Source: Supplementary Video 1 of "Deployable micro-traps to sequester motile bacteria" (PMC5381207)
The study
The authors 3D-print microscopic polymer particles (micro-traps) with openings leading into inner chambers, put them in liquid containing swimming bacteria, and test whether and how the particles affect the number of bacteria in the liquid.

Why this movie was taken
It shows one free (deployable) micro-trap in liquid with motile bacteria, by transmitted-light optical microscopy in greyscale; no fluorescent marker is described. The egg-shaped particle is about 150 × 220 µm, made of semi-transparent resist, with stacked chambers and funnel-shaped apertures (45 µm narrowing to 10 µm over 25 µm) connecting them with the outside. The bacteria are probably E. coli JM109 in LB medium, the strain used with deployable traps, but the strain, and the time since mixing, are not stated for this movie. Single view. Scale bar 75 µm. The printed clock runs from 00:00:00:00 to 00:00:11:17, probably hours:minutes:seconds:frames, so about 11.6 s.

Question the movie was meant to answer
Where are bacteria found relative to the micro-trap (inside, outside, or on its outer surface), and do they move there?

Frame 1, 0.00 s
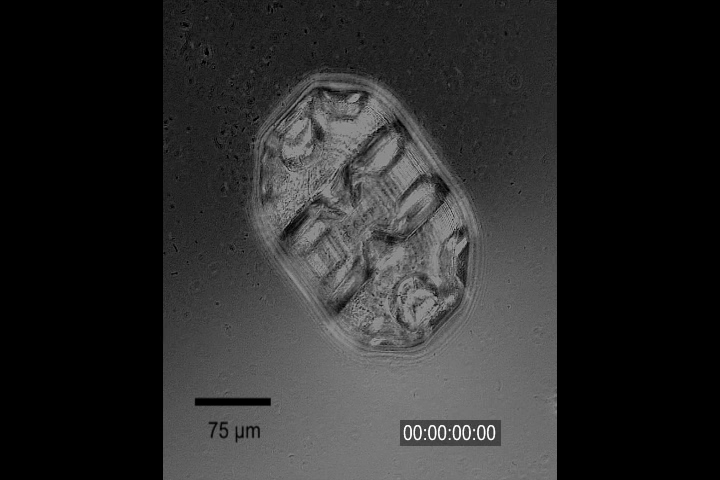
Swimming bacteria share the liquid with a hollow polymer micro-trap, and the question is whether their own motility carries them into its chambers and keeps them there. If these are *E. coli*, as is probable, each cell is a rod about 2 µm long, driven by rotating flagella. From other work, such cells alternate straight runs of roughly 20 µm/s with brief reorienting tumbles, gather at surfaces, and can be concentrated by asymmetric obstacles because they are self-propelled (PMC12423643). A funnel should exploit this: its wide outer mouth intercepts many paths, while its 10 µm inner opening, still several cell lengths across, is a small target for a cell trying to leave. Capture would then need no attractant, although chemotaxis could contribute.

At this moment bacteria-sized dark specks and short rods lie scattered in the liquid and crowd along one flank of the trap's far end. Within about 40 µm of that wall they are roughly twice as dense as farther out on the same side, where the lighting is similar, so the crowding is probably real at this depth. A few touch or nearly touch the outer wall, but no continuous layer coats it. Fine dark grains also pepper the chambers. These are probably bacteria already inside, but resist texture or cells above or below the trap could look similar; movement of the grains will be the test. By the scale bar the trap measures about 190 × 285 µm, some 1.3 times its stated size, so distances and speeds read from the bar may be up to a quarter too high.

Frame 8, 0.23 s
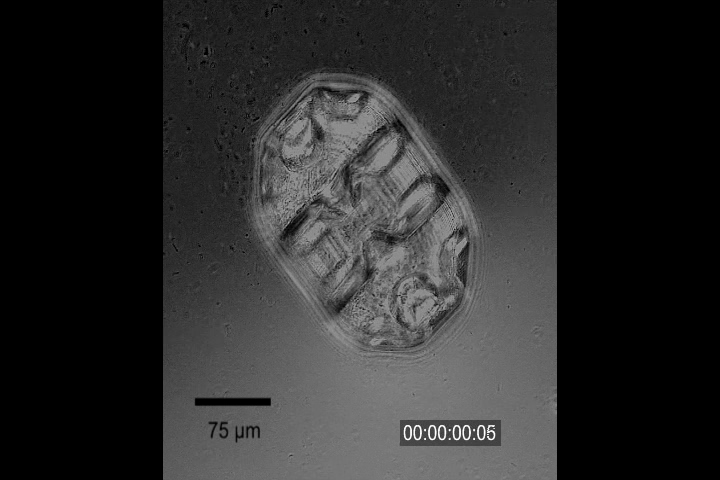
Some bacteria are already swimming: in this quarter second at least three dark cells in the liquid beside the trap each travel about 5–6 µm on straight courses, or 24–27 µm/s. That is a typical *E. coli* run speed, and their separate directions, among neighbours that hardly move, argue for flagellar propulsion rather than a current. All three courses have a component toward the trap, but none reaches it, and no cell is seen entering or leaving.

Other cells do not run. In the liquid beyond the trap, one curved rod now looks straighter, and another has changed its angle and shifted by no more than a cell length or so; wobble, Brownian rotation, or drift through focus would each explain this. The trap holds still. The grains in its chambers largely keep their arrangement over so short a time, although they change somewhat more than the solid parts of the trap do, so they remain only possible bacteria.

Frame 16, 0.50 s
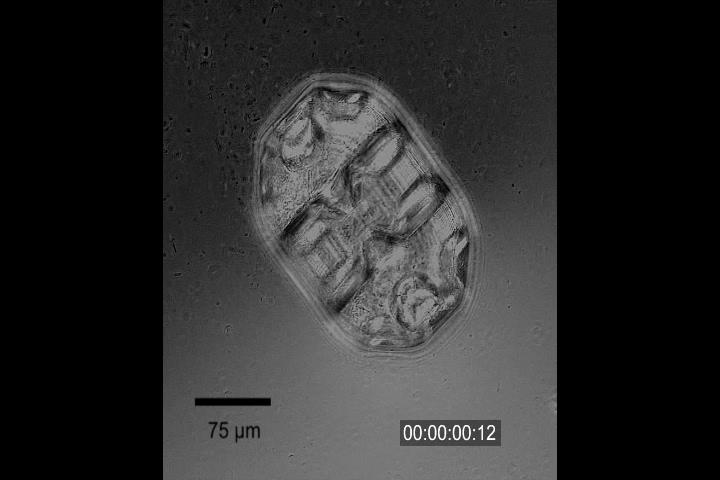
Several bacteria continue their runs while others turn on the spot. One dark cell off the trap's flank has now covered about 12 µm since the start on a straight line slanting toward the trap, and at least three more move at 15–27 µm/s elsewhere in the liquid, one of them starting to skirt the trap's far end. Their headings differ, as expected of independent swimmers. None is seen crossing an aperture.

Among the slow cells, one rod tilts by roughly ten degrees and its neighbour also turns, each almost in place. That fits cells held near a surface or swimming too weakly to travel; thermal rotation or flagellar wobble could produce such small turns. Beyond the trap wall, a faint speck becomes a compact dark dot, probably a cell rising or sinking into focus, so some movement is vertical and hidden in this view.

Inside, the chamber grains flicker in contrast more than the surrounding resist does. Jostling bacteria could do this, but the change is still small. The outer surface gains no visible layer of cells.

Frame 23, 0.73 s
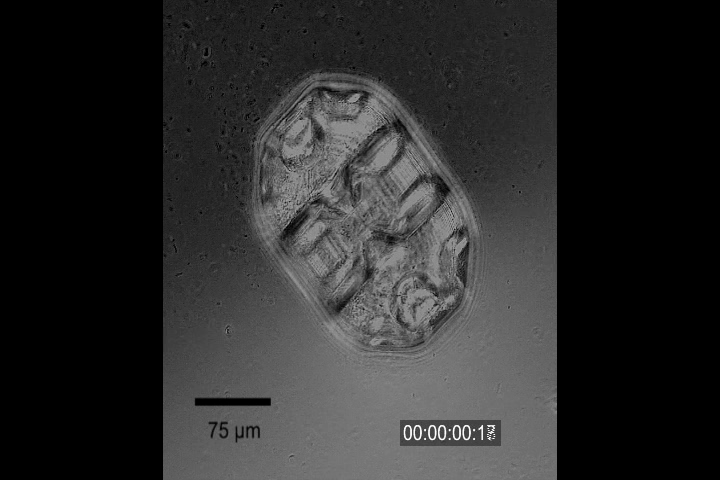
A bacterium is travelling past the trap's far end at about 30 µm/s, and another at the outer edge of the view has just begun a run toward the flank, while most cells near the trap make little net progress. Only self-propulsion readily explains such fast cells among neighbours that shift by about 2 µm/s or less. No cell is seen crossing an aperture in this quarter second.

The specks just beyond the nearby chamber end move much less than a run would carry them. They are probably non-motile, hovering or surface-held cells, or debris.

Some cells change contrast instead of place. A hook-shaped cell or particle beside the trap sharpens into a dark outline, while a rod in the open liquid fades to a pale, doubled outline. Each could be tilting or changing depth, but widely separated objects change together, so a slight focus or compression shift is at least as likely. That weakens my earlier reading of a darkening dot as vertical movement. The chamber grains keep most of their pattern, so trapped swimmers remain unproven.

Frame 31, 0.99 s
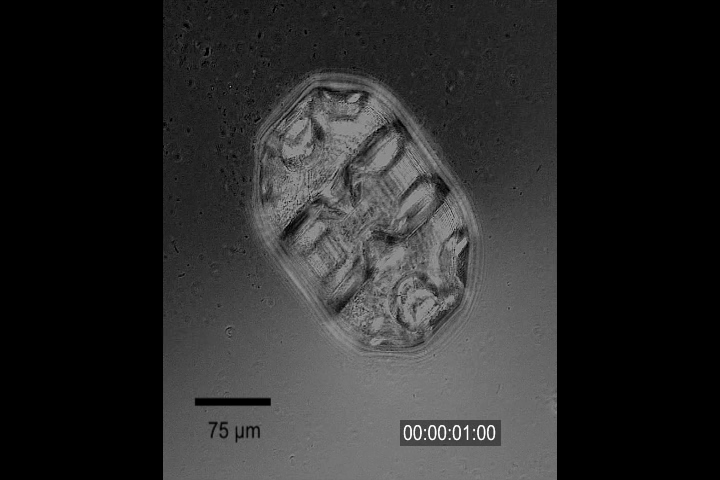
Over the first second, some bacteria have swum tens of micrometres while others have barely moved, so the population is mixed in motility. One cell beside the trap's far end has covered nearly 30 µm at about 30 µm/s. Another, which entered from the edge of the view, is now running at a similar speed almost straight toward the trap's flank. No cell visibly crosses an aperture.

The specks beyond the nearby chamber end have shifted only a few micrometres. These cells are probably weakly motile, non-motile or held near a surface, so they do not represent the whole population. Some may be pivoting in place: in the open liquid, one short rod now appears as a compact dot, as if tipped end-on, and the rod that had faded is dark and slender again. Meanwhile the hook-shaped object beside the trap softens to a pale ring. These reversals could reflect wobble or a small focus change acting oppositely at different depths.

The chamber grains still change more than the resist around them, but slowly, and no continuous cell layer forms on the outer wall.

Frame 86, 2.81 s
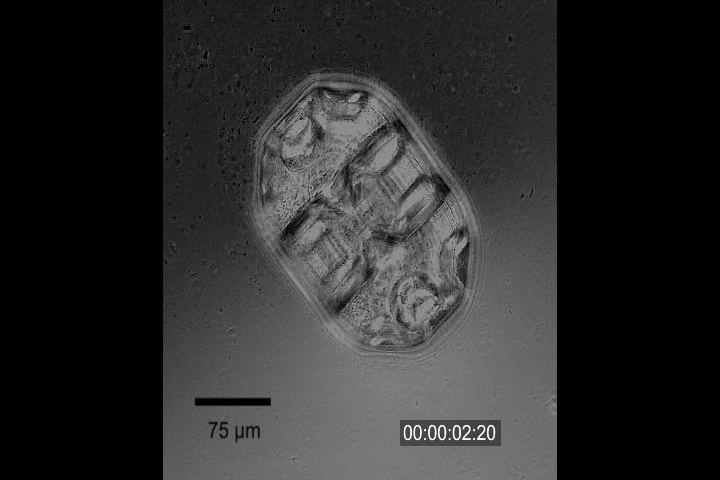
A bacterium swims straight toward the trap but is lost before it reaches an entrance. Since about 0.6 s it has run some 45 µm at 28 µm/s along its heading, and it vanishes near 2.3 s at the edge of the crowded band, roughly 40 µm from the flank wall. It probably changed depth or became one dark cell among many. A second swimmer meanwhile covers over 50 µm in a nearly straight line past the far end, so cells pass the trap as well as approach it.

The slow cells drift. A slender rod beyond the nearby end ends up roughly 5 µm from its earlier place, and the crowd along the flank shifts together at about 1.5 µm/s, parallel to the wall. Their shared direction points to a gentle current. One rod stays against the outer wall throughout, so cells may linger there.

Inside, the grains of both end chambers have largely rearranged while the solid parts keep their pattern. One dark speck in the nearby end chamber can be followed as it moves about 5 µm toward the middle of the trap. The grains are therefore probably bacteria, already present before the movie began, since no cell is seen crossing an aperture.

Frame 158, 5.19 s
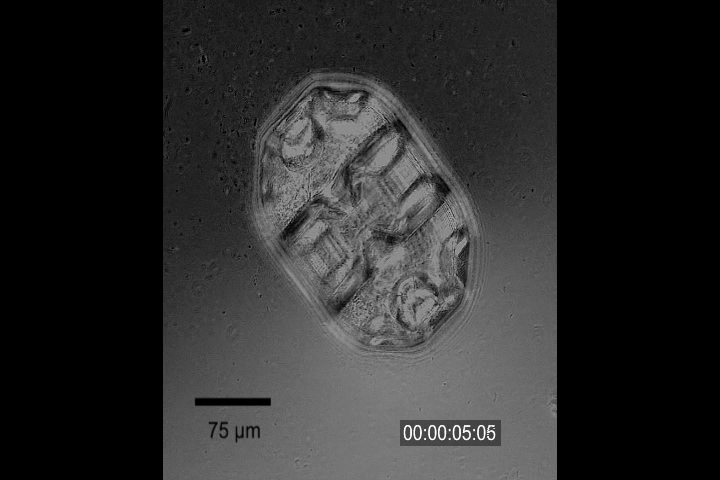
Bacteria keep swimming past and toward the trap on top of a slow drift that carries the rest. One cell runs about 35 µm at 25 µm/s off the flank; another approaches the far end at about 28 µm/s; and the swimmer followed since the start keeps its nearly straight course past the crowded flank at 30 µm/s, without turning in. None is seen crossing an aperture.

Beyond the nearby end, a slender rod, a compact dark speck and a fainter speck each shift only about 4–6 µm in 2.4 s, all mainly away from the trap, and the crowd along the far flank slides parallel to the wall at 1–1.5 µm/s. For these slow cells a gentle local current is likelier than independent swimming. The trap does not move with it, probably because it rests on a surface.

Inside, the chamber grains again exchange positions far more than the surrounding resist changes. A distinct dark speck in the nearby end chamber moves several micrometres toward the middle of the trap, opposite to the drift outside, so it is unlikely to be a cell floating freely above or below. Occupied chambers are now the better reading.

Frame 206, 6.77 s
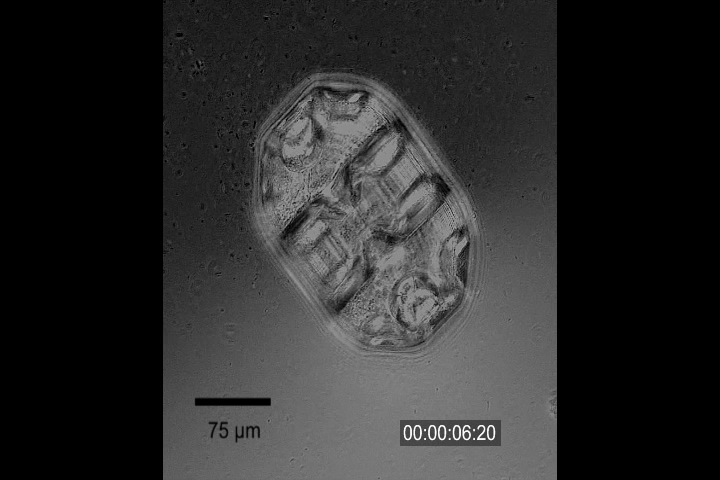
A pulse of current now sweeps the liquid around the trap, and the chamber contents do not follow it, which strengthens the case that those grains are enclosed cells. Between about 5.2 and 6.8 s slow specks beyond the nearby end and around the far end shift together at 3–9 µm/s; near the end wall, a slender rod and a compact speck each travel about 8–9 µm. The crowd beside the flank moves less sideways, about 1 µm/s, as expected where a wall or floor slows the liquid. The trap is fixed, and the grains in its chambers show almost no shared sideways motion yet keep rearranging. Cells lying very close to the trap's upper or lower face could also be sheltered, so this is strong but not final evidence.

The rod glides obliquely to its own long axis, whereas a flagellated cell swims mostly along it, so it is probably drifting. Other bacteria swim through the current: the one passing the flank covers about 50 µm at 33 µm/s, and two on the opposite side run at about 26 µm/s in different directions.

No cell is seen crossing an aperture, and no continuous layer builds on the outer wall.

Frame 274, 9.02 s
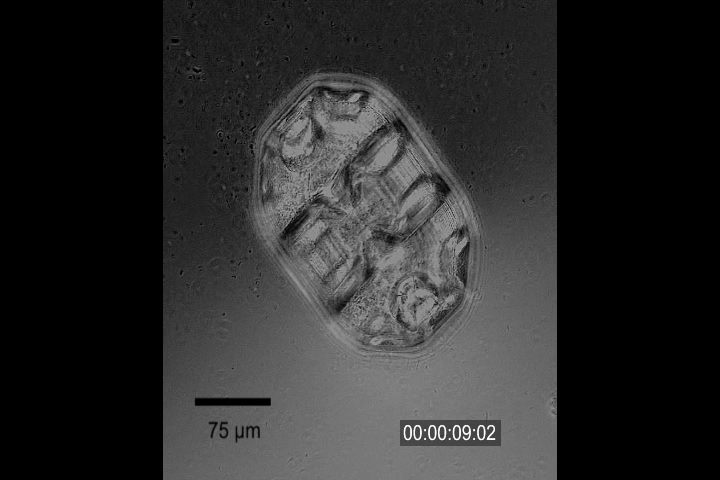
Bacteria in the open liquid are pushed back and then outward again as the current reverses, while a new rod heads off from the trap's nearby end. Slow specks return at a few µm/s until about 7.9 s, then move outward at about 3 µm/s; the chamber grains again ignore the change. At about 8.2 s a slender rod first becomes distinct over the rim of the end wall, and by the end of the interval it lies some 10–15 µm farther out, aligned with its path. Its speed exceeds the current's, so it is probably swimming. Its earlier path is hidden by the trap, so it may have come out of an aperture or passed above or below.

Another long rod, farther out, moves about 10 µm, or 4–5 µm/s, nearly along its own axis, so slow swimming may add to the drift. It looks about 8 µm long, well above the 2 µm I assumed, and may be an undivided filament or cells joined end to end, although blur could lengthen it. The swimmer beyond the flank covers nearly 70 µm at 30 µm/s, now leaving the trap behind.

In the nearby end chamber one dark speck moves about 6 µm in 1.4 s toward the middle of the trap. No cell is seen crossing an aperture.

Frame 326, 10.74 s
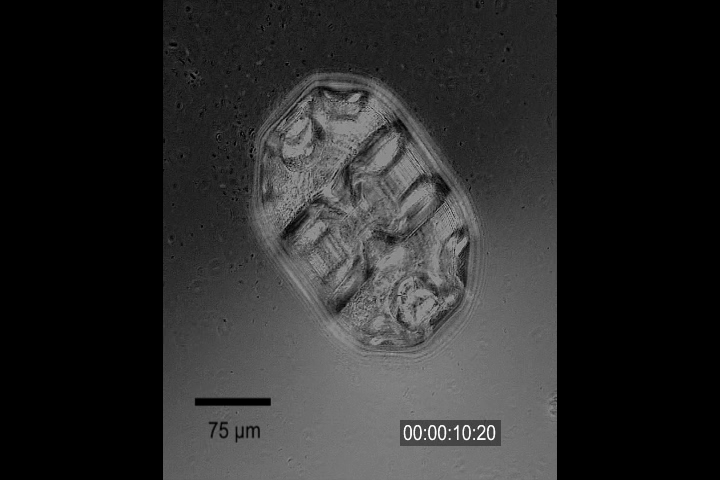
The rod that appeared at the trap's nearby end wall keeps swimming away from it. It covers about 27 µm in this 1.7 s, nearly 20 µm of that in the last second, within the typical range for *E. coli* runs. It keeps a nearly straight course along its own long axis, as expected when bundled flagella push a cell from behind. A compact speck nearby drifts only about 4 µm over the whole interval, so a shared current cannot explain this run unless flow differs sharply with depth.

On the other side, the fast swimmer followed since the first frames leaves the view at about 10 s. In ten seconds it travelled some 310 µm at a nearly constant 28–34 µm/s, curving gently past the trap's flank without a visible tumble or an attempt to enter. Passing close to the trap is therefore not enough for capture.

The rod's origin remains untraced, so it may never have been inside. No cell is seen crossing an aperture. The chamber grains continue to rearrange within their walls, and no continuous layer builds on the outer wall.

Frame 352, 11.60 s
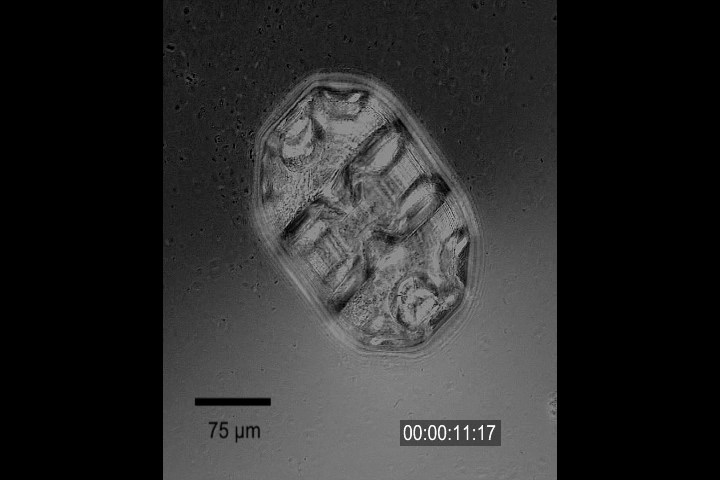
The same rod swims on from the trap's nearby end, covering about 14 µm in this last 0.9 s at roughly 16 µm/s along its long axis, while neighbouring specks mostly shift much less. Its brief compact look near 11.0 s fits a tilt; no change of heading is resolved. At the opposite end, another cell has appeared at the edge of the trap since about 10.4 s and runs outward at about 25 µm/s. Other swimmers move toward or past the trap, so these departures do not show that cells avoid it, and neither is seen leaving an aperture.

In the chambers, dark grains still shift within fixed walls, at most a few micrometres in a second. They are probably living cells jostling in a confined space, though resting cells moved by Brownian motion or stirred by neighbours could look alike. Along the far flank the crowd persists, and the rod lying against the outer wall has slid some 14 µm along it since the start, so cells linger at the surface without being firmly stuck.

Across these 11.6 s, bacteria are evident outside and probable inside, but entry itself was not seen. Capture may be too rare or too slow for this window; counting cells in the liquid over longer times would test it.

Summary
Flagellated bacteria, probably *E. coli*, explore the liquid by swimming, and the trap is designed so that cells entering its wide funnels rarely find the narrow way back out. Active swimming is visible from the first frames: single cells run at about 20–33 µm/s in many directions. One travels some 310 µm past the trap's flank in 10 s without turning in; another runs about 45 µm straight toward the flank (0.6–2.3 s) before it is lost. Other cells move slowly, at 1–3 µm/s, with a gentle current that pulses to 3–9 µm/s at about 5.2–6.8 s, reverses, and returns. From 8.2 s one rod swims away from the nearby end wall, and from 10.4 s another leaves the far end. Inside the trap, dark grains rearrange throughout while the resist stays fixed. No entry or exit is seen. Distances follow the scale bar; if the trap has its stated size, they are up to a quarter too high.

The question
The movie answers this partly. Outside: bacteria are in the liquid in every frame, some swimming and some drifting, and they crowd within about 40 µm of one flank of the far end, at roughly twice the density farther out. Inside: probably yes. The grains of the end and middle chambers change places over a second or two, change little over partitions and funnel walls, and do not follow the current pulses outside. A few specks can be followed for 5–7 µm. Cells sheltered just above or below the trap are not fully excluded. On the outer surface: a few cells lie against the flank wall, and one slides about 14 µm along it in 11.6 s; no continuous layer forms. Movement toward the trap occurs, but so does movement past and away from it, and no crossing of an aperture is resolved. The cells inside were presumably there before filming, so how they entered is not shown.

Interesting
1. One slender rod is about 8–9 µm long by the scale bar (2.81 and 9.02 s), and the rod leaving the nearby end is similar, while the fast swimmer by the flank is about 5 µm. They may be filaments, unseparated daughters or blurred normal cells. If filamentous, they might turn less readily and enter the funnels differently. I am moderately sure of the length, not its cause. Membrane and DNA staining at higher magnification would separate these.

2. Specks in the nearby end chamber creep at about 2 µm/s, several toward the middle of the trap and against the drift outside. Confined, crowded swimmers could stir the liquid or move deeper. I am fairly sure that the contents move, less sure that they advance. Confocal imaging of fluorescent cells, with an empty trap and a non-motile mutant as controls, would test it.

3. Cells crowd along one far flank but not equally on other sides. Swimmers may be held near the wall, as *E. coli* gathers at surfaces in other work (PMC12423643), or the current may collect cells there; attachment is unlikely for most, because the crowd slides along the wall at about 1.5 µm/s. Illumination and depth differ between sides, so the asymmetry is less certain than the local crowding. Three-dimensional tracking in still liquid would distinguish these.

